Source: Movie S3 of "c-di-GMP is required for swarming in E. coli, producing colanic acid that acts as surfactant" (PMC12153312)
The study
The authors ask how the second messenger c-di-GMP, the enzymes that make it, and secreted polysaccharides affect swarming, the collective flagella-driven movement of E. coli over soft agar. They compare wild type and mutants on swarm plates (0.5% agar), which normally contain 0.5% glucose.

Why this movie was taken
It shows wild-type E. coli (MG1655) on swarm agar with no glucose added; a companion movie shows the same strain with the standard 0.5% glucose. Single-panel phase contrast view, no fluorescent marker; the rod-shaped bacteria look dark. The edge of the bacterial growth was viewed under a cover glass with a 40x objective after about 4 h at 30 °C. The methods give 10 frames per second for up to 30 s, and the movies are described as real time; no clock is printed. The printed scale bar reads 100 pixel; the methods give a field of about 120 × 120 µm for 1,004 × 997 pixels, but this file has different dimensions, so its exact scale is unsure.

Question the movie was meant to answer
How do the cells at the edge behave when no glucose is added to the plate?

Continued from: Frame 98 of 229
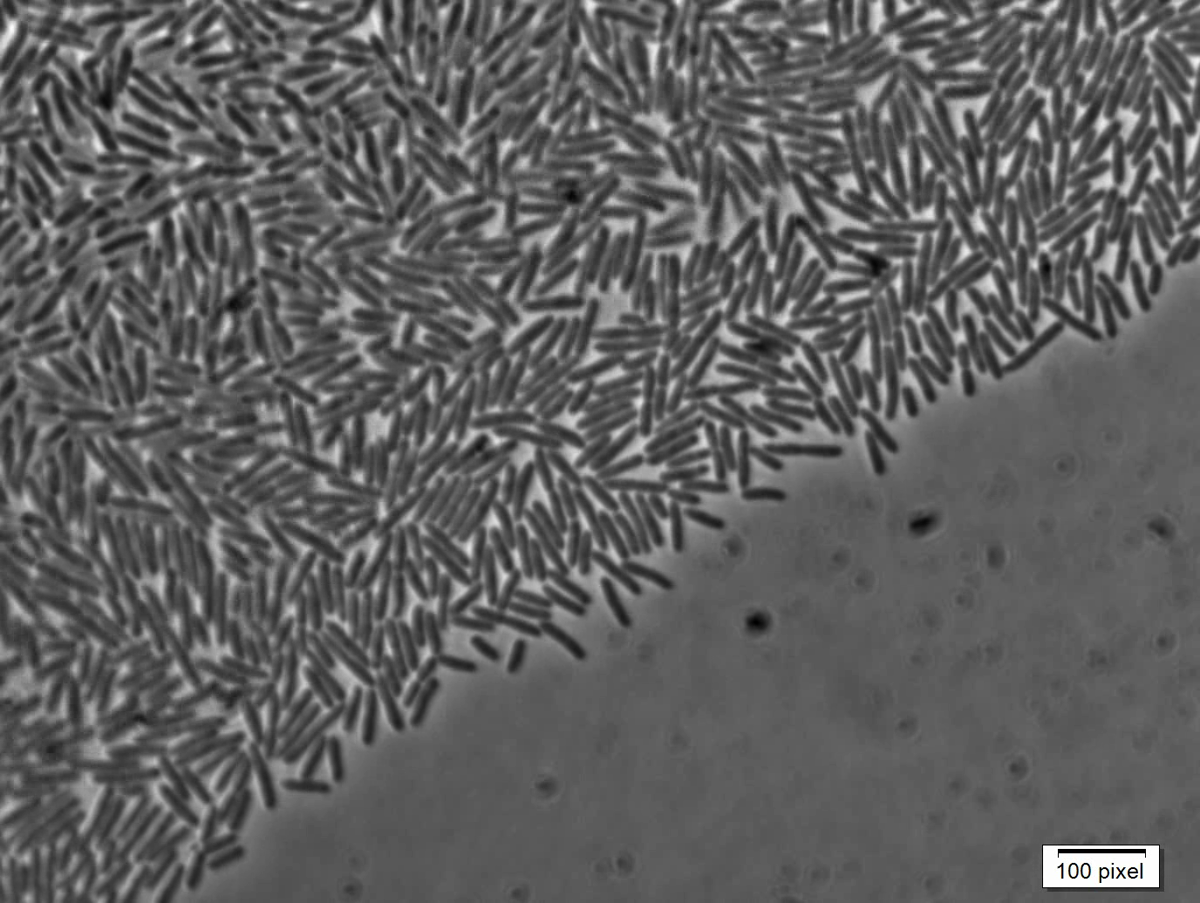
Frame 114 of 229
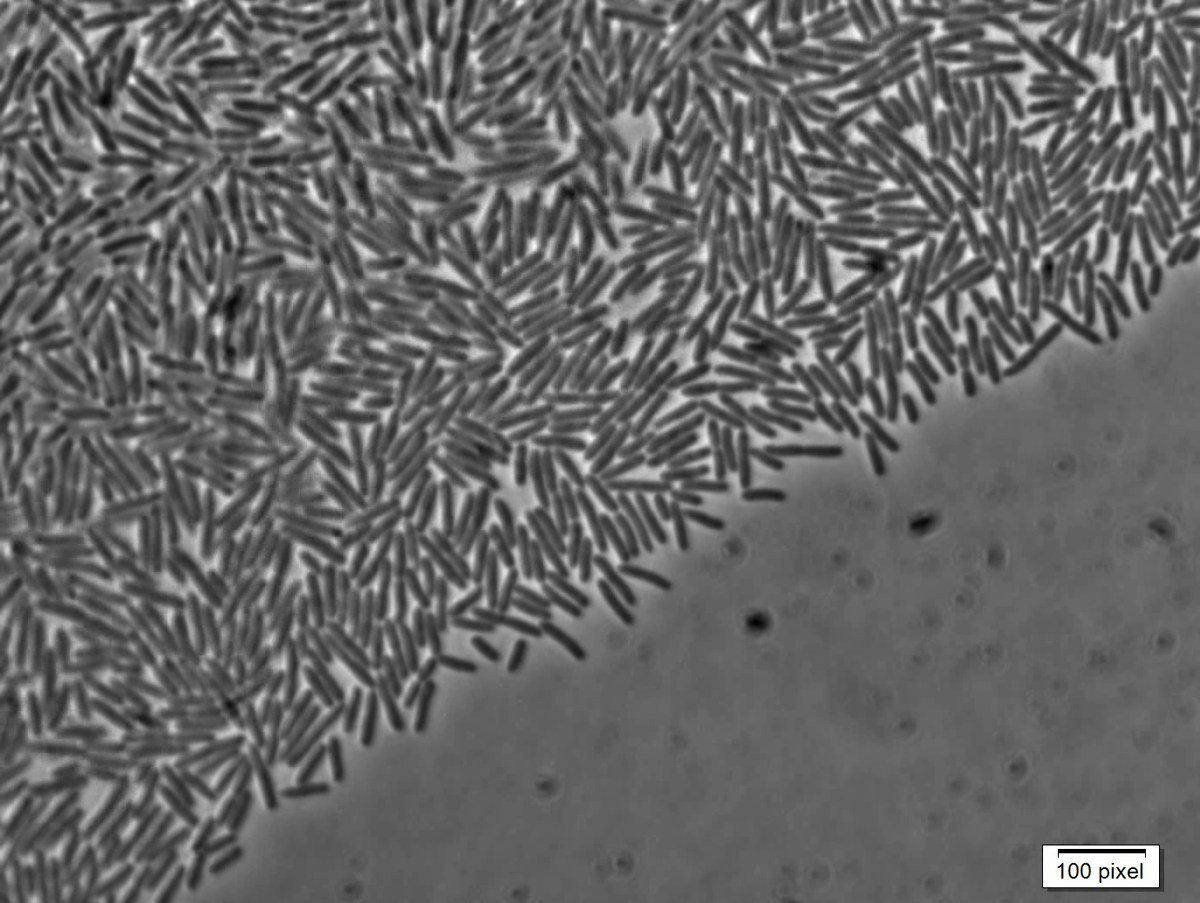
The mobile zone now reaches closer to the rim, and the slow margin behind the outermost rows gives way locally. In about 1.6 s, a pair of rods arching across the rear of a side-by-side raft shifts, and then diagonal rods take its place. The raft, which had kept its order, loosens and leaves a clearing only a few cells behind the front. Packing therefore slows these cells without permanently locking them, and rods there probably go quiet or resume moving as their neighbours push or make room. Strong adhesion of this whole zone looks less likely.

Deeper in, the clearings left at the start have filled within about 0.8 s, while others open toward the rim and, by the end, higher in the colony.

The outermost cells still do not advance: two rim rods only tilt. Even with the swarm remixing so near, the boundary holds, so the limit probably lies at the film's edge rather than in a lack of motile cells behind it. The core of the deep quiet patch persists.

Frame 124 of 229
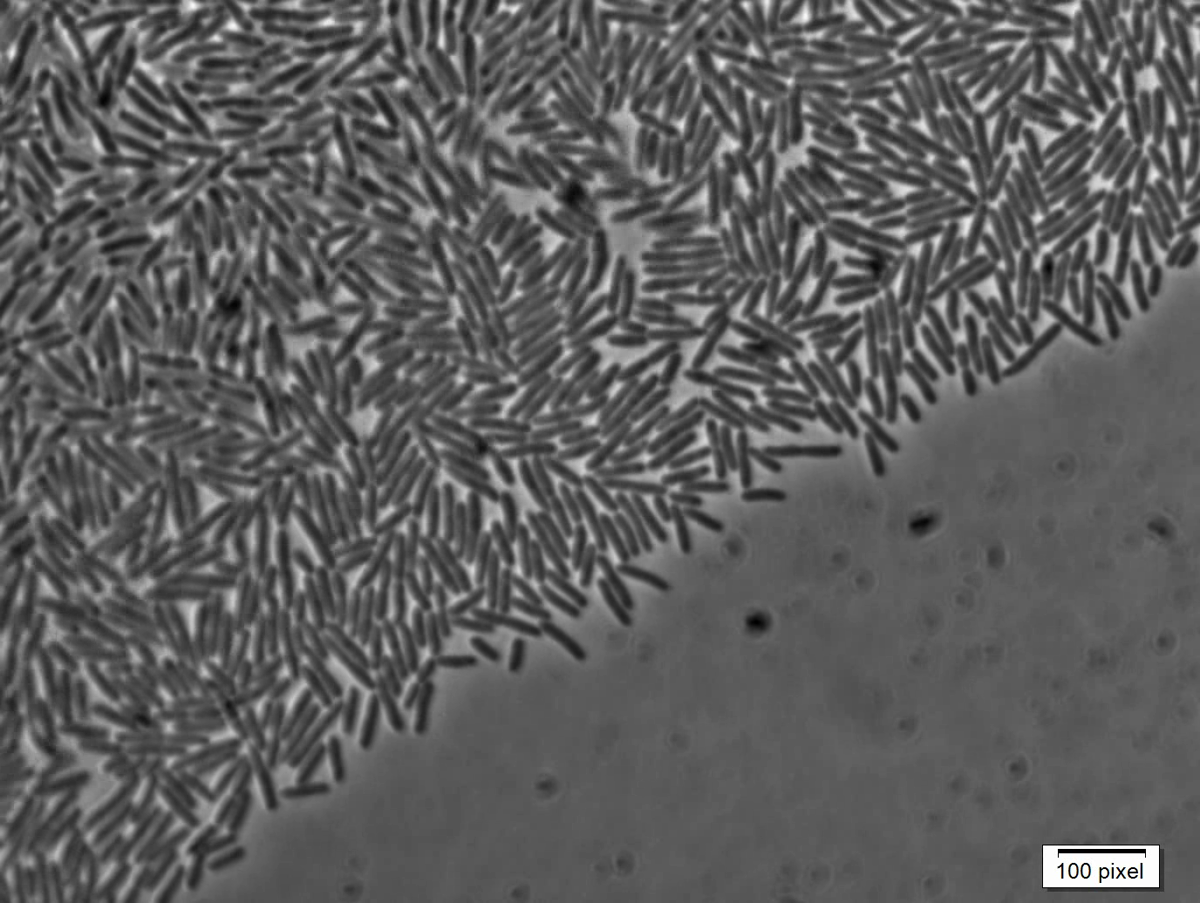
The interior swarm splits into streams and briefly stable islands, still without moving the front. Over about 1.0 s, rods in the upper interior swing around and through shifting clearings, some blurred by speed. On the rimward side of this activity, a ladder of side-by-side rods assembles within about 0.3 s and then largely holds for the remaining 0.7 s. A second, oblique raft deeper in also keeps its arrangement while its neighbours change. Side-by-side contact probably makes rods resist flow as a block, so stillness does not require thin fluid or the edge, though their motors' state is not visible.

The clearing a few cells behind the front persists at first, then is mostly filled by the end. This local refilling again favours reversible crowding over fixed adhesion.

At the rim, two neighbouring rods pivot slightly, one toward the horizontal and the other upright, but neither moves outward, and the V-shaped pair is unchanged. The interior's bursts still stop short of the probable film-edge barrier.

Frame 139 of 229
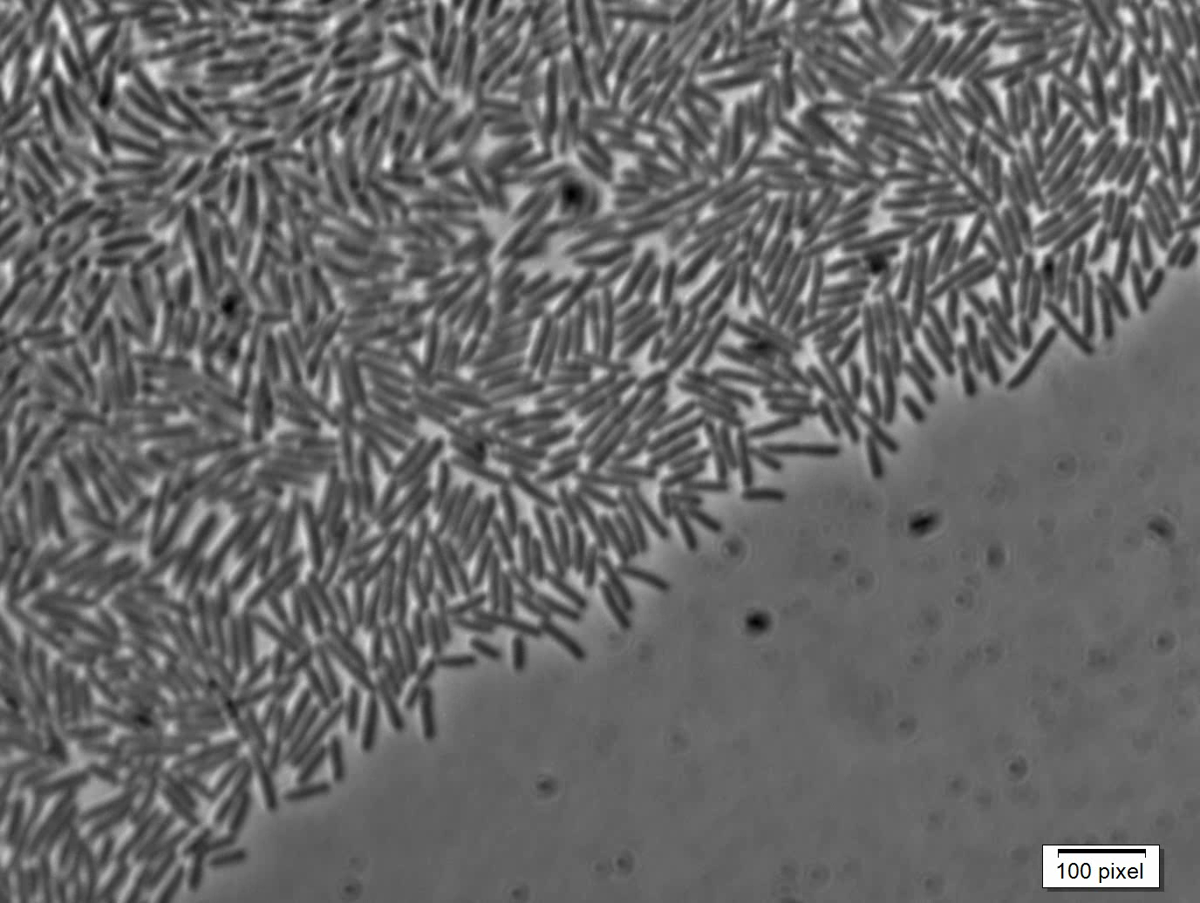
The swarm dissolves the islands it had just built, so side-by-side packing delays cells for about a second rather than arresting them. The ladder of rods beside the upper clearing comes apart within about 0.7 s, and a fan of differently angled rods replaces it. The oblique raft deeper in survives longer, shifting slightly toward the rim as a block, then is partly broken up in the last half second. Its rods were probably carried by neighbours' pushes and flow, whether or not their own flagella were running.

About 0.7 to 1.0 s in, a burst of fast cells sweeps the old clearing site, blurred while rods around them stay sharp. The site fills, then reopens in a different shape. The softer look of the final interior is partly focus, so I do not read it as extra speed.

At the rim, a few rods tilt, and one nearly upright rod swings through a small angle and edges slightly outward. The V-shaped pair and front line hold, still suggesting confinement at the film's edge.

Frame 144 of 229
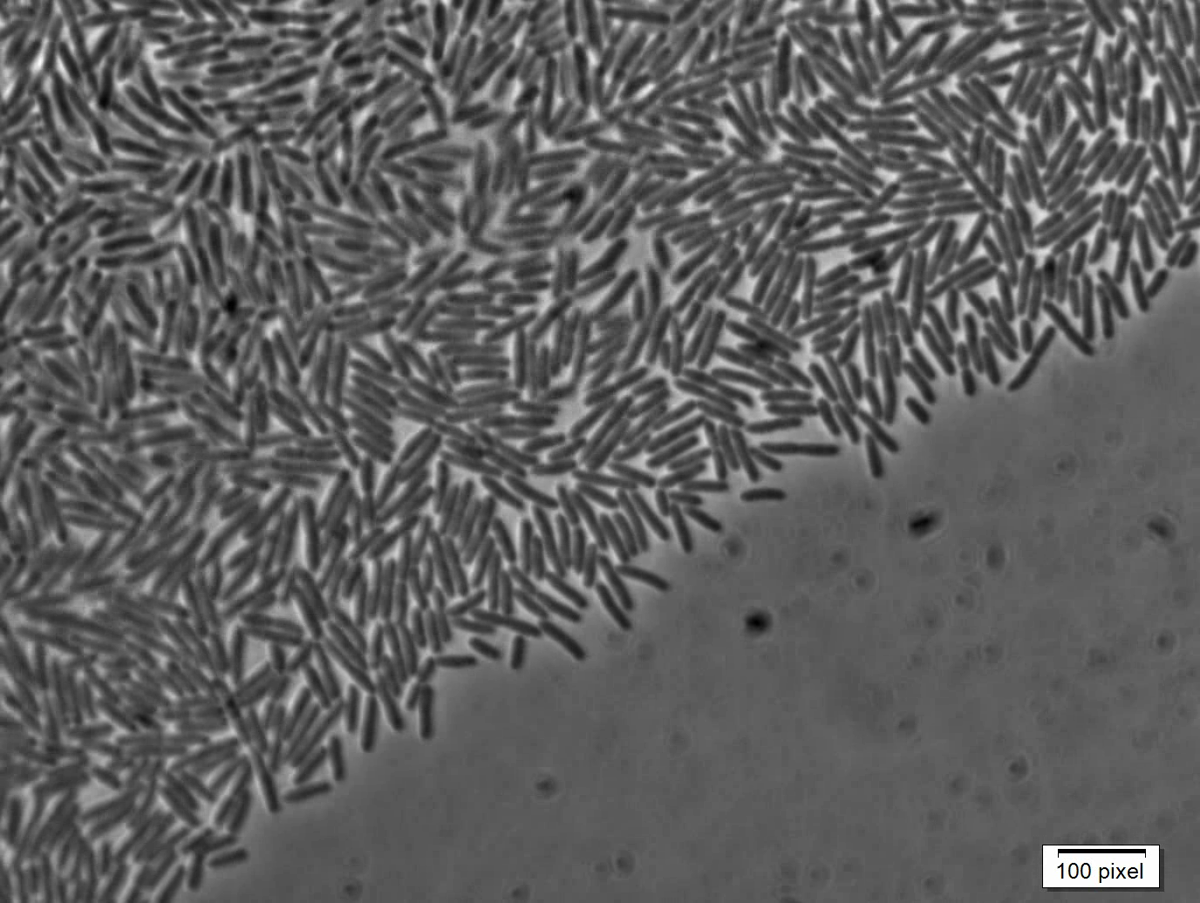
The interior swarm turns part of itself over within half a second, while the rim cells hold their places. Below the upper clearing, an oblique group of rods swings nearly crosswise within about 0.2 s, its axis turning by roughly 50°, and side-by-side rods fill out a crosswise stack that lasts to the end of the interval. A raft of nearly upright rods just beside it loosens and becomes partly blurred but stays roughly upright, so blocks with very different axes sit one cell length apart. Such local turning is expected when crowded swimmers deflect and align by collision and shared flow. No cell needs to sense a common direction.

The upper clearing fills as rods sweep around it in a curved, blurred stream, then space opens on its rimward side. On the left flank, too, rods regroup into loosely parallel streams.

Between this flow and the edge, a side-by-side raft barely shifts, so motion still fades within a few cell lengths. The V-shaped pair, front line and core of the deep quiet patch do not visibly change, consistent with confinement at the probable film edge.

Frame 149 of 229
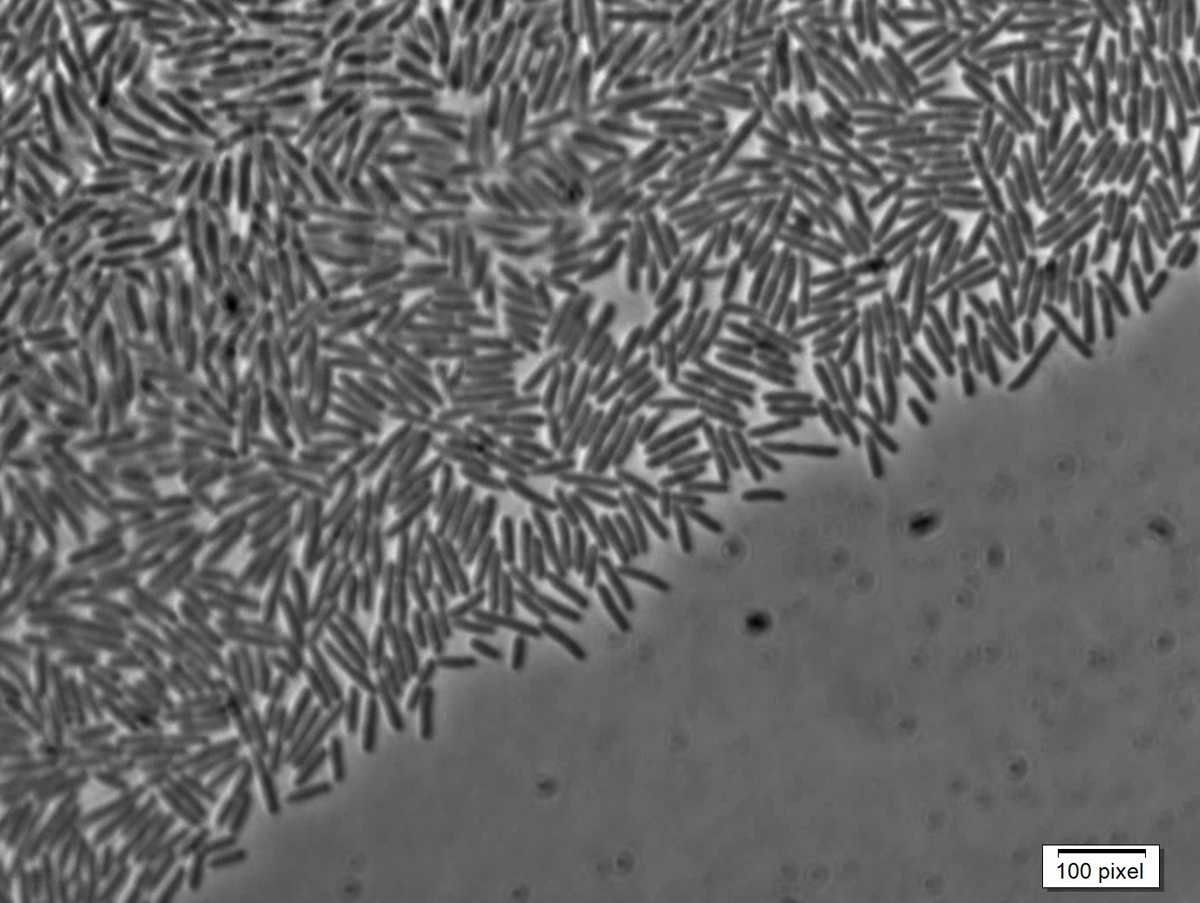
Part of the swarm briefly drives toward the rim, but the crowd absorbs that push before it reaches the front. In the first 0.2 s, a stream of slanted rods, blurred by speed, runs into the space beside the crosswise stack. By about 0.3 s these rods are sharp again and packed side by side, only several cells behind the edge. A clearing then opens at their rear and remains at the end, probably because the group moved on faster than followers could replace it. The crosswise stack alongside keeps most of its order, so rafts with very different axes can sit next to each other.

Farther from the rim, the upper clearing shifts and is largely filled by rods sweeping in crosswise, still blurred in the last frame.

The outermost cells, including the V-shaped pair, do not visibly move. Even a rimward burst therefore dissipates in reversible packing, which probably shields the film edge from most of the interior's push.

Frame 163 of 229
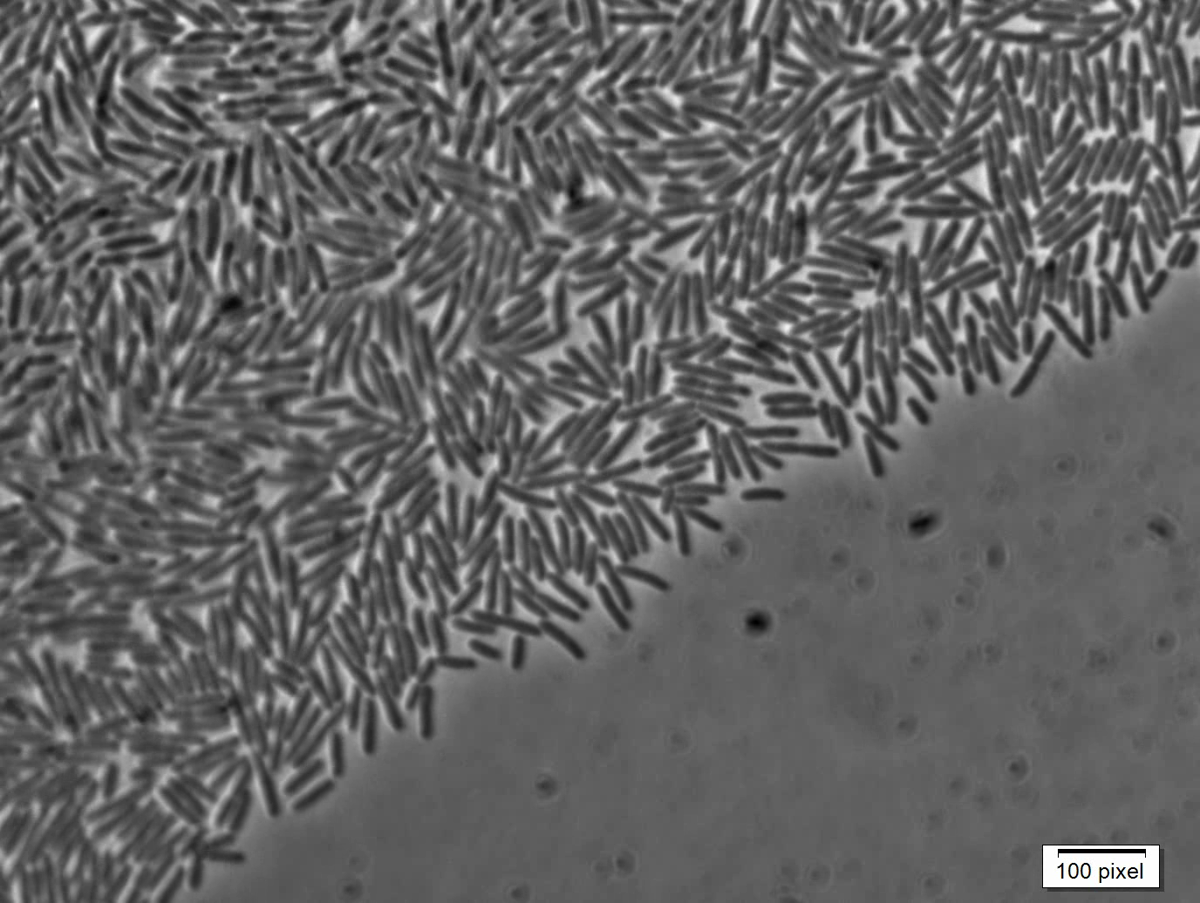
The swarm rebuilds its rafts again, and the rimward burst of the last interval proves temporary. The crosswise stack holds for only about half a second, then fans apart as curved, blurred streams pass behind it. By about 0.9 s a blurred stream of steeper rods crosses its site, and at about 1.2 s sharp, nearly upright rods stand there, reaching the rear of the quiet margin. The slanted raft beside it outlasts the stack, but its rods end pointing in several directions. The axis at one site has thus turned from crosswise to nearly upright within about a second, supporting collision and shared flow over any fixed template for alignment.

Rows just behind the front mostly keep their order, apart from a few rods changing angle. At the rim, a rod far down the edge tilts steeper, and a near neighbour pivots flat late in the interval, while neither moves clearly outward. The V-shaped pair, front line and core of the deep quiet patch persist, so the swarm still mixes without expanding, probably held at the film's edge.

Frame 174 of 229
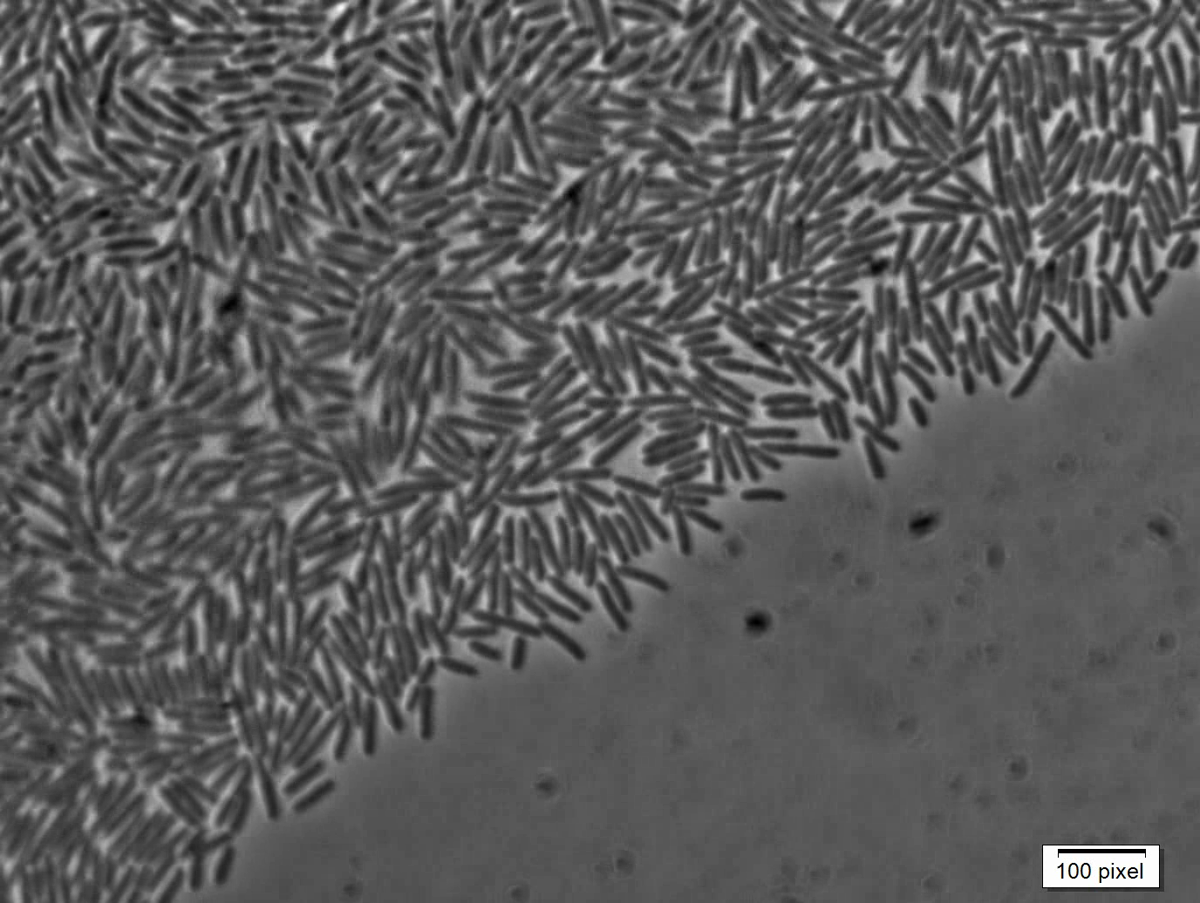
The nearly upright raft that stood behind the quiet margin has dissolved into the swarm, lasting only a fraction of a second. It loosens within about 0.2 s, and by 0.4 s its site holds a swirl of curved, blurred rods a few cell lengths across. By 0.6 to 0.7 s the swirl has opened into a broad, blurred stream of slanted rods, and by the end these have slowed into small fans with differing axes. Elongated swimmers pushing on shared fluid are unstable when aligned, in other dense suspensions as in theory, which probably explains why rafts keep buckling into swirls. The motors need not stop for this slowing, since converging groups can jam one another.

A few rows from the edge the side-by-side rods stay ordered, so the swirl's motion dies out there. Yet far down the rim an upright edge cell abruptly backs into the crowd by about a third of its length, mostly within 0.1 s, and then stays wedged beside upright neighbours. In other *E. coli* swarms, jammed cells free themselves by reversing (PMC7326100), so this cell may have swum backwards, though a pull from moving neighbours is possible. Either way it was not firmly stuck. A rim rod nearby that had pivoted flat swings back to steep within about 0.9 s. The V-shaped pair, the rest of the front and the core of the deep quiet patch hold.

